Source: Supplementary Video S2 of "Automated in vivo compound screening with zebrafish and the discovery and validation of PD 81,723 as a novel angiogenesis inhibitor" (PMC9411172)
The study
The authors screen a library of clinical compounds in living zebrafish embryos for effects on blood vessel growth, then test one selected compound, PD 81,723 (described as an allosteric potentiator acting at the adenosine A1 receptor), in zebrafish and in cultured human umbilical vein endothelial cells (HUVECs).

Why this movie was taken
It is the wound healing/cell migration assay. HUVEC layers at about 70–80% confluency were scratched with a p200 pipet tip and filmed on a widefield microscope at 10x, 37 °C and 5% CO2. Images are greyscale; no fluorescent marker is mentioned for this assay. Four panels: top row, vehicle control (0.05% DMSO); bottom row, 50 µM PD 81,723; left column, complete endothelial growth medium with VEGF-A (20 ng/ml); right column, the same medium without VEGF-A. Each panel is one representative site. One image every 30 min for 24 h; the printed clock runs from 30 to 1440 min. Scale bars 50 µm.

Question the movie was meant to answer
How do the cells and the gap change over 24 h in each condition, and do the compound or the absence of VEGF-A make any difference?

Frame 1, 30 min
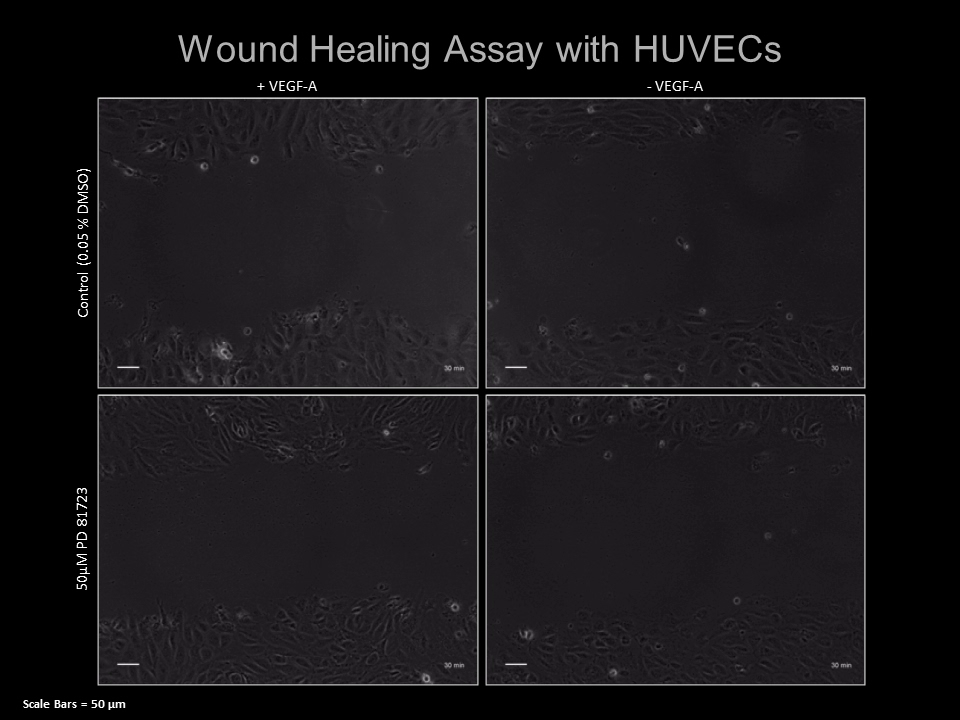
Human umbilical vein endothelial cells normally line a vessel as a thin, adherent sheet joined by VE-cadherin junctions. Scratching the sheet removes neighbours from one side of the margin cells. In endothelium generally, freed cells then extend Rac- and actin-driven lamellipodia, grip the substrate through integrins and crawl into the space, pulling followers along. VEGF-A, acting through VEGFR2, promotes this migration as well as survival and division. The experiment asks whether closure depends on added VEGF-A, and whether PD 81,723, thought to enhance adenosine A1 receptor signalling through Gi, changes it. Over 24 h division could also help fill the gap, so closure alone does not measure migration.

At 30 min the cells have barely begun to respond: all four wounds are open and nearly cell-free, with ragged margins and no broad advancing front. Behind the margins the cells are attached and mostly elongated, with small spaces expected of a subconfluent layer. A few rounded, refractile cells at the edges and in the gaps are probably scratch-damaged or detached, though some within the layer could be dividing. The wounds start unequal, roughly 300–400 µm across and narrowest with compound plus VEGF-A, so each must be judged against its own start. No treatment effect can be read yet.

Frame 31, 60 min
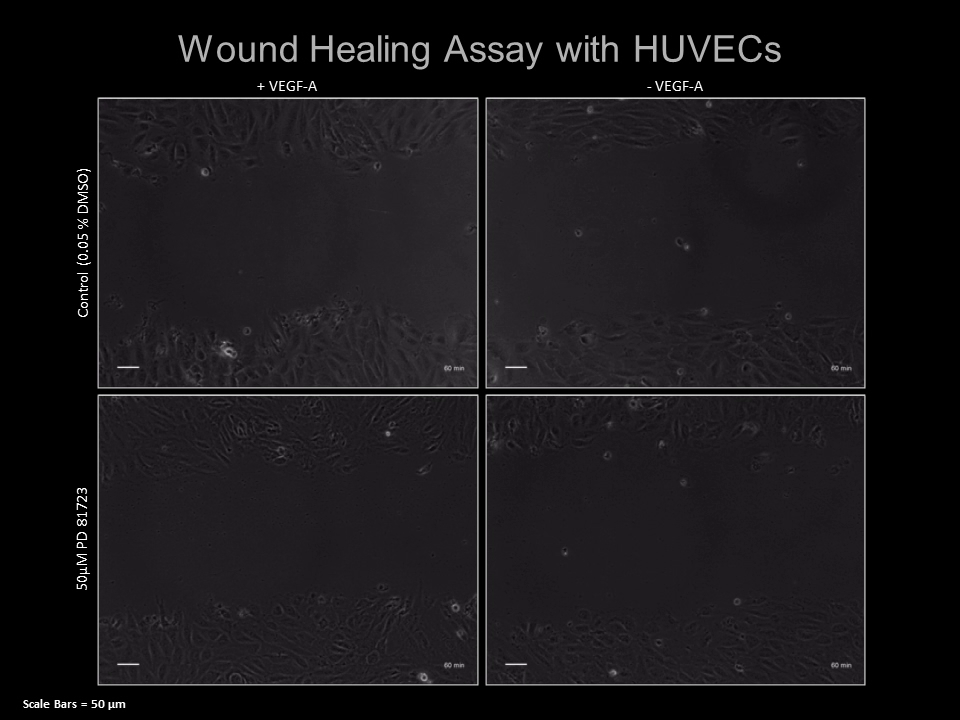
The margin cells are still in the early phase of the wound response, probably reorganising actin and adhesions and polarising toward the free space rather than crawling in as a sheet. In all four conditions the wound margins stay close to their 30-min positions. Some cells at and behind the edges look flatter and more drawn out, most readably in the two vehicle layers, which would fit re-spreading after the scratch, though a small focus change could contribute.

The clearest change is in loose, rounded cells. Without VEGF-A, new ones appear in mid-gap in both the vehicle and compound wounds, while one in the compound wound disappears. Arriving isolated and far from either margin within 30 min, they are more likely drifting or settling than migrating. The pair in the vehicle gap without VEGF-A holds its place but has not spread, so it is settled or weakly attached. Neither VEGF-A nor PD 81,723 has a readable effect on closure yet.

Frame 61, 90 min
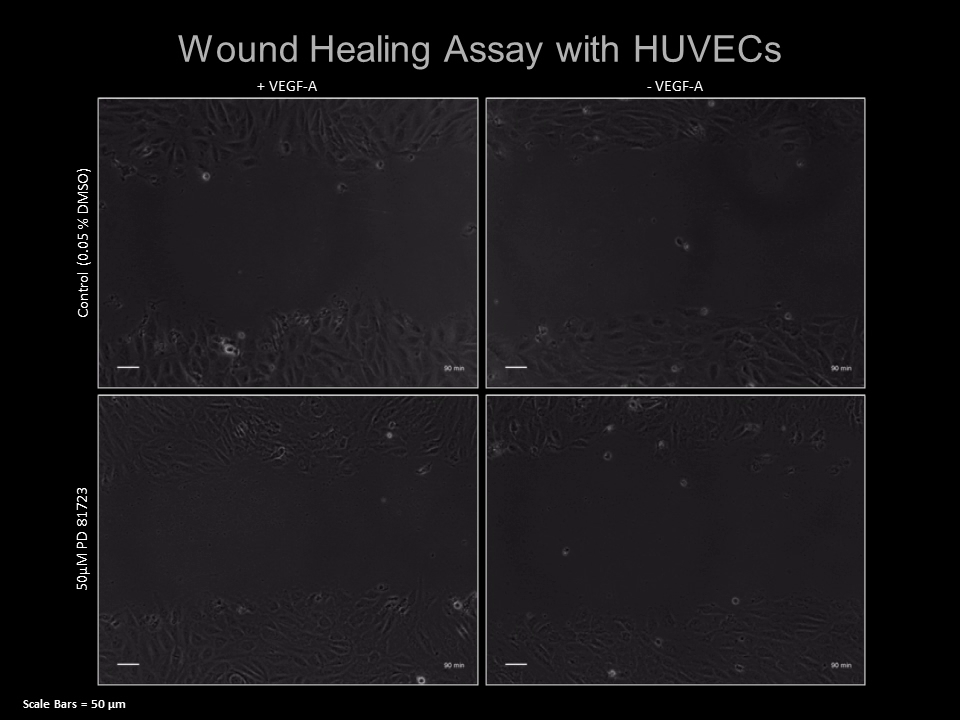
The margin cells are still in the preparatory phase, flattening and lengthening before any collective advance. The clearest sign is along the lower edge of the vehicle wound with VEGF-A, where tapered cells point into the gap and a few edge cells reach slightly farther. This fits early protrusion and new integrin adhesions, though actin and adhesions are not labelled. In the vehicle layer without VEGF-A, a conspicuous cell that rounded up just behind the lower edge gives way to two small bodies joined side by side, so it has probably divided, though simple re-spreading beside a neighbour is possible. Any net margin movement is too small to rank the treatments.

The isolated mid-gap cell that appeared in that same wound at 60 min has vanished, supporting the view that it was loosely attached. New rounded bodies appear in both VEGF-A wounds, again more likely drifters than migrants. The neighbouring pair without VEGF-A and two loose cells in the compound wound without VEGF-A stay put but remain round, so they are held to the substrate without spreading.

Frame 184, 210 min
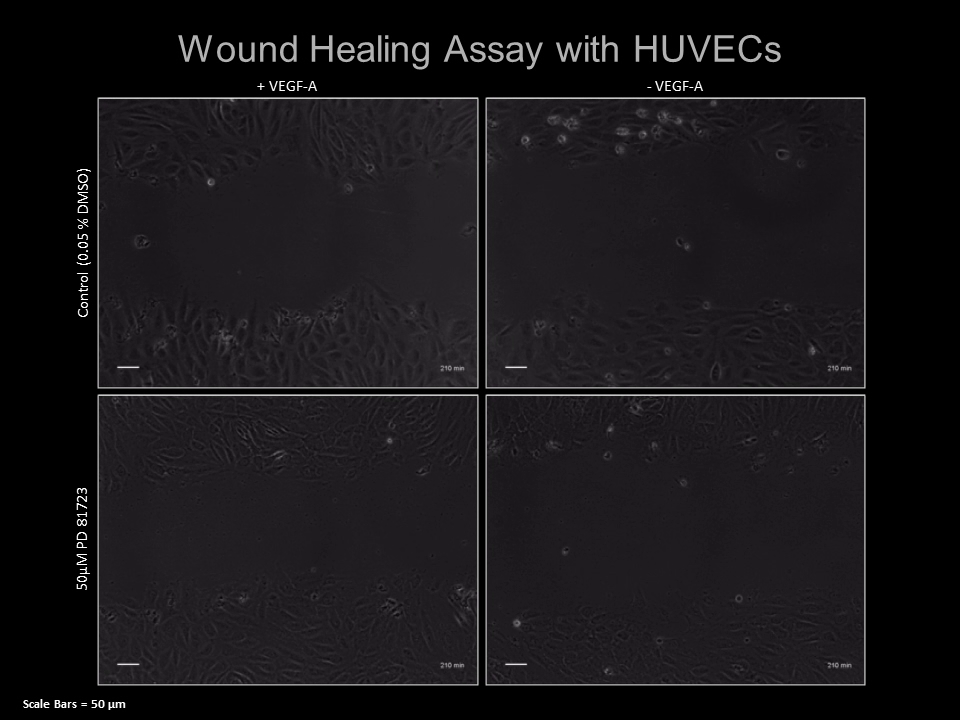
The margin cells have moved from preparation into slow crawling. The clearest advance is in the vehicle layer with VEGF-A, where the gap narrows by roughly 45 µm in two hours and elongated cells point into it, still backed by the sheet. This fits protrusion and traction at the front with followers keeping contact. Vehicle without VEGF-A and compound with VEGF-A each gain about 30 µm, while compound without VEGF-A hardly moves. One site per condition makes this only an early ranking. Near the upper margin of the vehicle layer without VEGF-A, a refractile cell with paired dark bars at 150 min is replaced by flat cells at 180 min, as expected of a division.

The abrupt change is in the upper sheet of that same layer: about a dozen bright bodies appear together, nearly all between 180 and 210 min. Several are granular and lobed, lying among elongated cells that remain. Near-synchronous blebbing death best fits this look; a shower of loose, already dying cells landing there is not excluded.

In the gaps without VEGF-A, the vehicle pair and the two compound-treated cells remain fixed and unspread.

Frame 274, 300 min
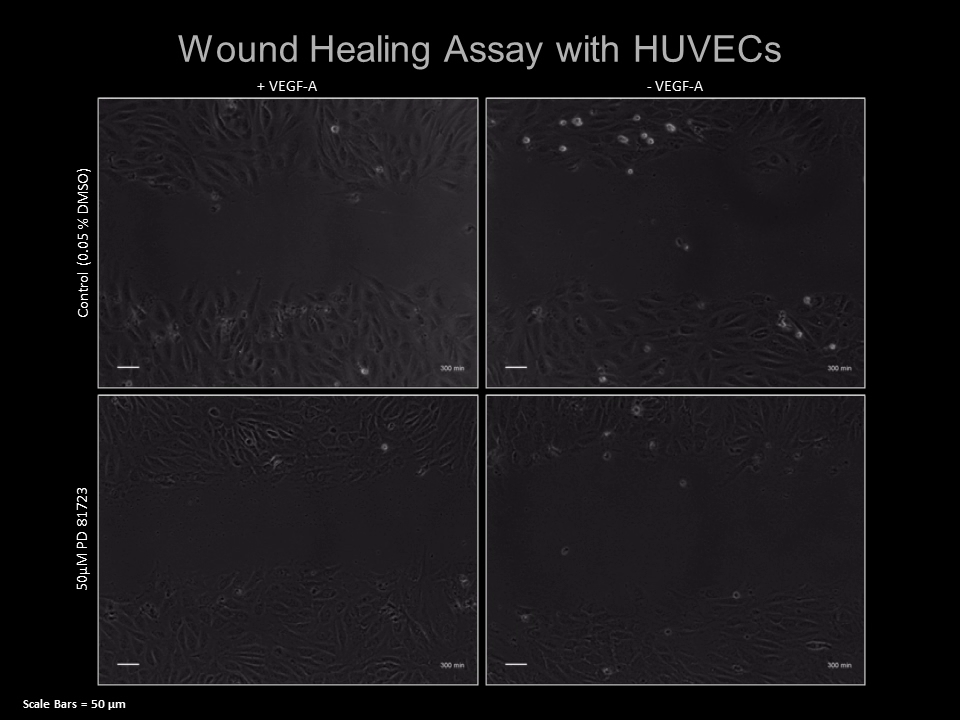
The margin cells are now crawling steadily, and the vehicle layer with VEGF-A shows it best, closing about 55 µm in 90 min. Its lower front has moved beyond a row of scratch debris that previously lay almost at the edge, and several long, tapered cells point into the gap ahead of broader neighbours. They resemble the leader cells described in other migrating sheets, probably pulling through integrin adhesions while junctions keep followers attached. Vehicle without VEGF-A and compound with VEGF-A each gain slightly under 40 µm, so early crawling requires neither the added factor nor a compound-free medium. Only the combination lags clearly, at about 20 µm or less.

In the vehicle layer without VEGF-A, the granular bodies have tightened by 240 min into smooth, compact, bright spheres that stay put. Blebbing followed by condensation fits dying cells; such persistence rules out mitosis. The same layer also divides: a rounded cell at 210 min gives way to two cells by 240 min, and a refractile spindle at 240 min to two flat cells by 270 min. The persistent round bodies in the VEGF-A vehicle sheet are not dividing. The fixed gap cells without VEGF-A still have not spread.

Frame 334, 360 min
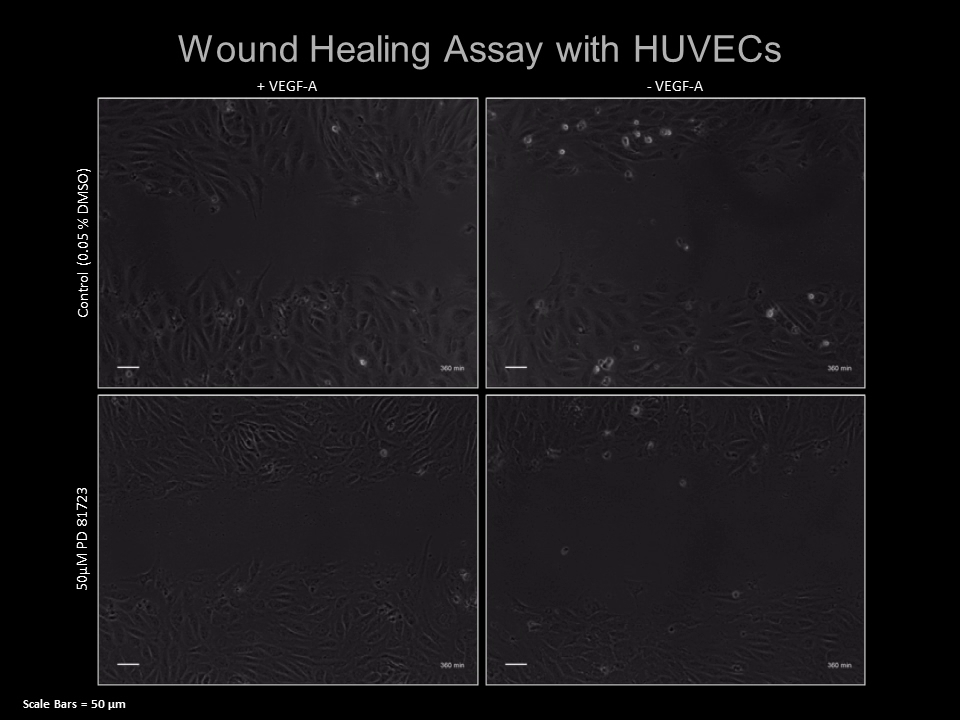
The margin cells keep crawling, and leaders now stand out at individual points along the front. In the vehicle layer with VEGF-A, tapered cells from the upper sheet reach deeper into the gap while the lower front also gains ground, with followers close behind. Without VEGF-A, a cell on the lower vehicle margin extends a long, thin process over this hour, so directed protrusion still occurs without the added factor, perhaps supported by other factors in the medium. Compound-treated cells with VEGF-A also hold slender processes into the gap, and their gap narrows by about 25 µm against 35 µm for the vehicle, so PD 81,723 slows but does not abolish advance. Without VEGF-A, its fronts hardly move.

In the vehicle layer without VEGF-A, the bright bodies in the upper group stay round while becoming smaller and dimmer, and they are carried along with the advancing sheet. This suits shrinking dead cells riding on it, not live cells starting to spread. More round bodies gather deep in the lower sheet. The fixed gap cells remain unspread.

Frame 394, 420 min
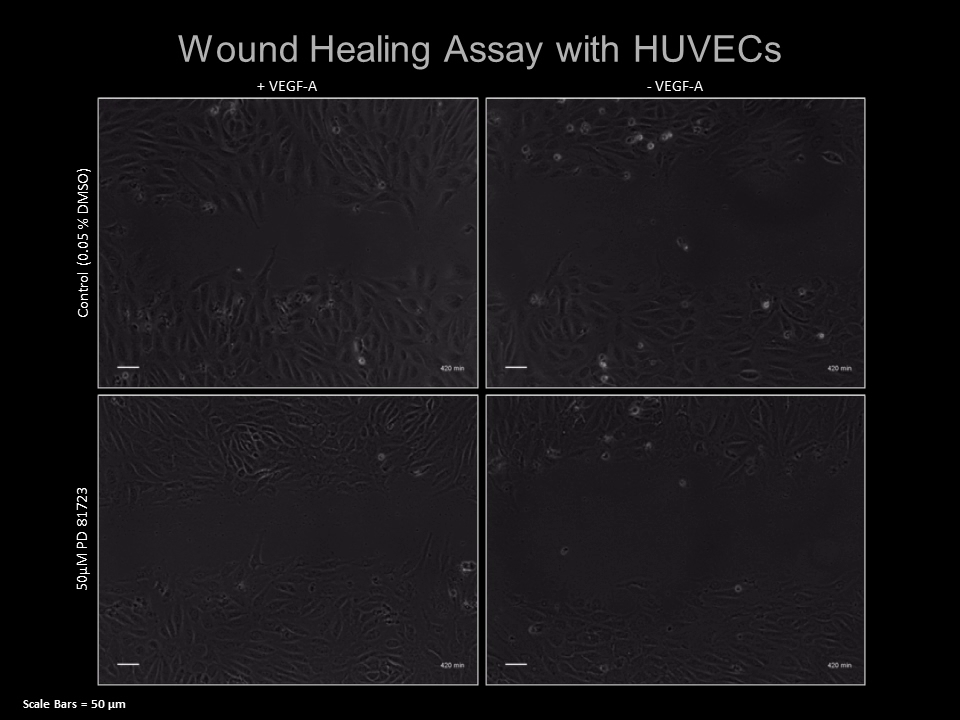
The margin cells are now completing crawling steps rather than only sending out processes. On the lower vehicle margin without VEGF-A, the thin process seen at 360 min no longer leads much farther, but its cell body has moved up behind it, making a stout spindle in the gap. This fits protrusion and adhesion followed by actomyosin pulling the body forward. With VEGF-A, facing vehicle leaders have both advanced, leaving a much narrower gap between their tips, with broader followers behind. In the compound-treated layer with VEGF-A, a slender process now rises from the lower margin and the gap closes by a further 25 µm or so, slower than the vehicle's 40 µm.

Deep in the lower vehicle sheet with VEGF-A, a flat cell contracts and turns refractile beside a body that has been round for hours. The neighbour may be entering mitosis, but the two are not daughters. Without VEGF-A, two flat vehicle cells also contract into refractile ovals by 420 min, as cells do when they enter mitosis. The bright bodies keep shrinking and the fixed gap cells remain unspread.

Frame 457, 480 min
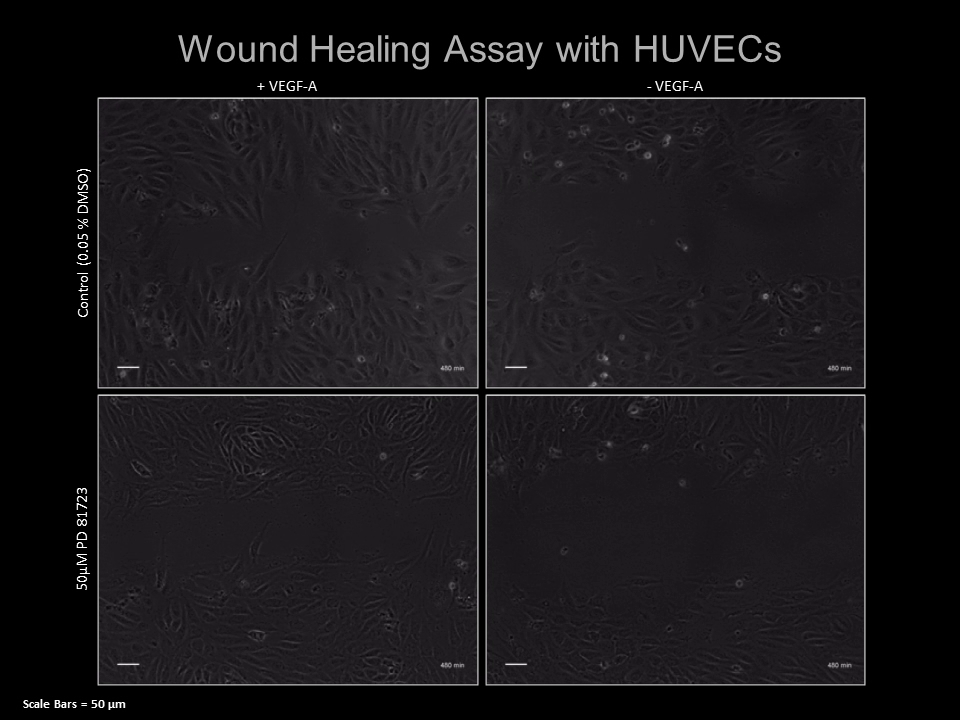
The margin cells keep crawling, now with broader followers coming up behind the leaders. In the vehicle layer with VEGF-A, the lower leader has pushed past the level of the facing upper tip, although the two lie side by side without clear contact, and flattened lower-margin cells fill in elsewhere. Without VEGF-A, the vehicle spindle gains a little ground and turns obliquely while neighbours move up behind it, so it is steering as well as pulling.

In the compound-treated layer with VEGF-A, the slender process from the lower margin has become a spindle reaching well into the gap, and the broad front follows more slowly. Without VEGF-A, compound-treated fronts barely move; by now that gap has closed about 15% of its starting width, against roughly 65% for vehicle with VEGF-A and 35–45% for either single change.

Division continues in parallel. Without VEGF-A, both refractile ovals in the vehicle layer have become pairs of flat cells by 450 min. With compound plus VEGF-A, an oval cell at 450 min becomes two by 480 min. PD 81,723 therefore does not stop cycling. The fixed gap cells stay round.

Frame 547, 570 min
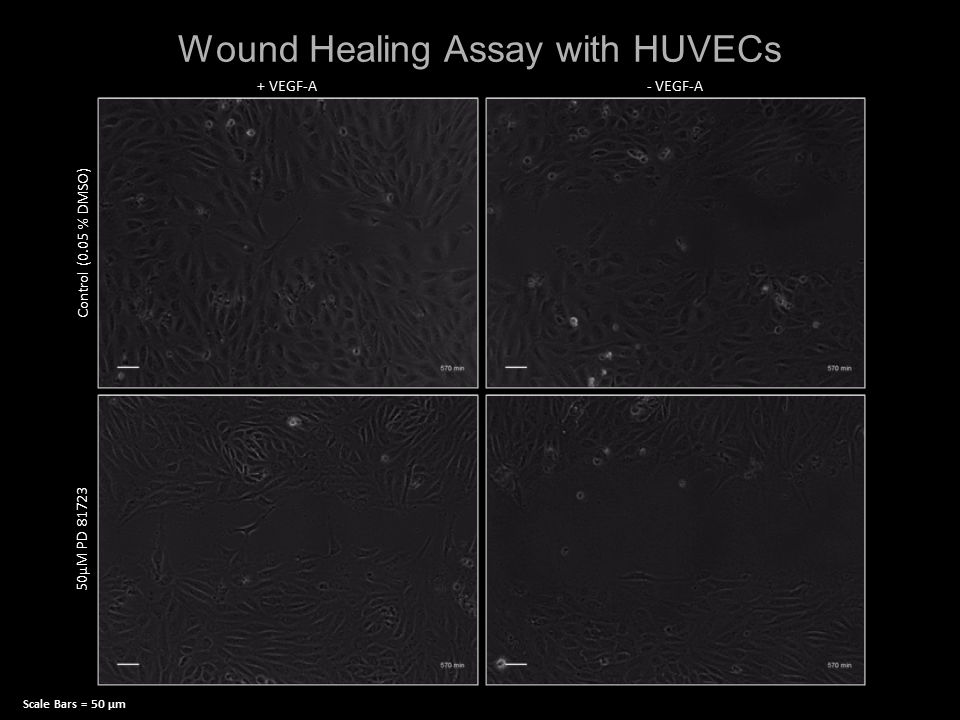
The fronts in the vehicle layer with VEGF-A are now beginning to meet. The lower leader stretches a long process past the upper tip until their outlines appear to touch, while margin cells also close in on either side. New junctions would need VE-cadherin labelling to confirm. Margin cells divide as they go: two round up, at 510 and 540 min, and each becomes two flat cells within 30 min. Without VEGF-A, vehicle leaders and followers keep advancing across a wider gap.

With PD 81,723 plus VEGF-A, the lower-margin spindle has left its sheet and become a multipolar cell near the upper margin, so it crawls and repolarises without followers. An oval cell in the lower sheet also divides by 510 min. Without VEGF-A, the compound-treated gap stays widest, with mostly thin processes or cells lying along its edge.

A round cell in that gap, if the same one throughout, travels roughly 400 µm in 90 min without protrusions, too fast for endothelial crawling, supporting drift. Deep in the lower vehicle sheet without VEGF-A, a mottled cell at 510 min condenses into a compact bright body by 540 min. A cell in the upper compound-treated sheet with VEGF-A does the same. Both fit blebbing death.

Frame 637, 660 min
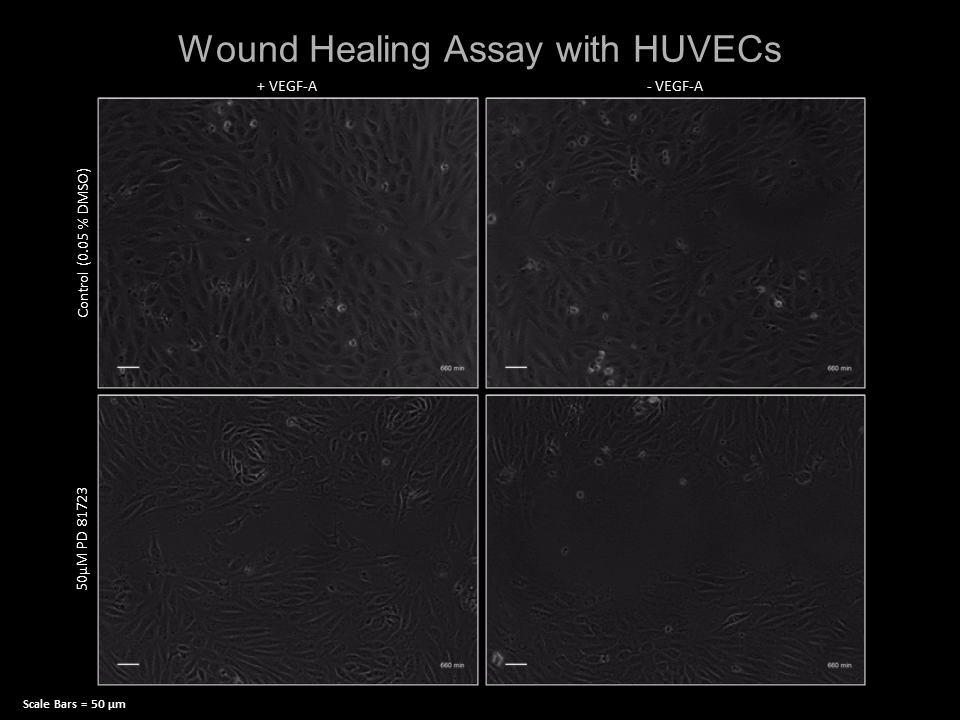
The endothelial sheet in the vehicle wound with VEGF-A is now becoming nearly continuous: broad, flattened cells occupy most of the former gap, leaving a small sparse region near its centre. The long leader process is no longer distinct among its neighbours, as expected if contact inhibition suppresses protrusion and junctions form, though neither is labelled. Without VEGF-A, vehicle cells also narrow their gap, but an open strip persists. One lower-front cell there becomes narrow and refractile at 630 min and is replaced by narrow flat cells lying side by side at 660 min, so it has probably divided at the front.

With PD 81,723 plus VEGF-A, the multipolar cell stays near the upper margin as neighbours approach, so the front closes slowly; behind it, an oval cell at 600 min becomes two by 630 min. Without VEGF-A, the compound-treated wound remains widest, and three round cells hold position without spreading.

The bright body in the lower vehicle sheet without VEGF-A becomes lobed, then smaller and dimmer, as expected of a cell breaking up after blebbing death.

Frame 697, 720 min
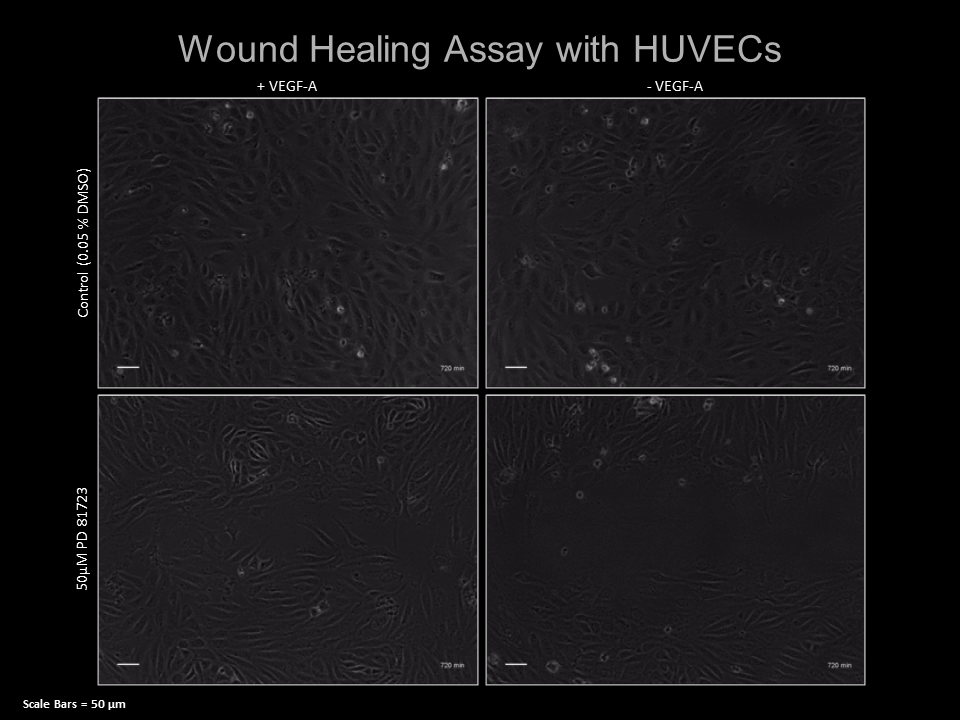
The vehicle endothelium with VEGF-A is passing from closing the wound to consolidating a sheet. Elongated cells lie across the remaining sparse region at 690 min, and by 720 min little open substrate is left, so crowding probably now limits crawling. Division still adds cells: an oval cell beside the former wound at 690 min is two flat cells by 720 min. Deep in the lower sheet, a round body has a second one beside it at 690 min, but neither flattens, so these look more like dying or settled cells than daughters. A round cell in the upper sheet becomes irregular and lobed, possibly blebbing.

Without VEGF-A, vehicle cells from both margins populate more of their gap, but an open region persists.

With PD 81,723 plus VEGF-A, several elongated cells now occupy the gap ahead of the lower margin, so advance is no longer confined to one isolated cell; closure is delayed rather than blocked. Without VEGF-A, compound-treated fronts creep, having closed somewhat over a quarter of the starting gap. In the lower sheet there, a refractile spindle at 660 min pinches into a dumbbell at 690 min and separates by 720 min, so these slowest cells still divide. The three fixed cells remain round. The combined condition shows the weakest migration at these sites.

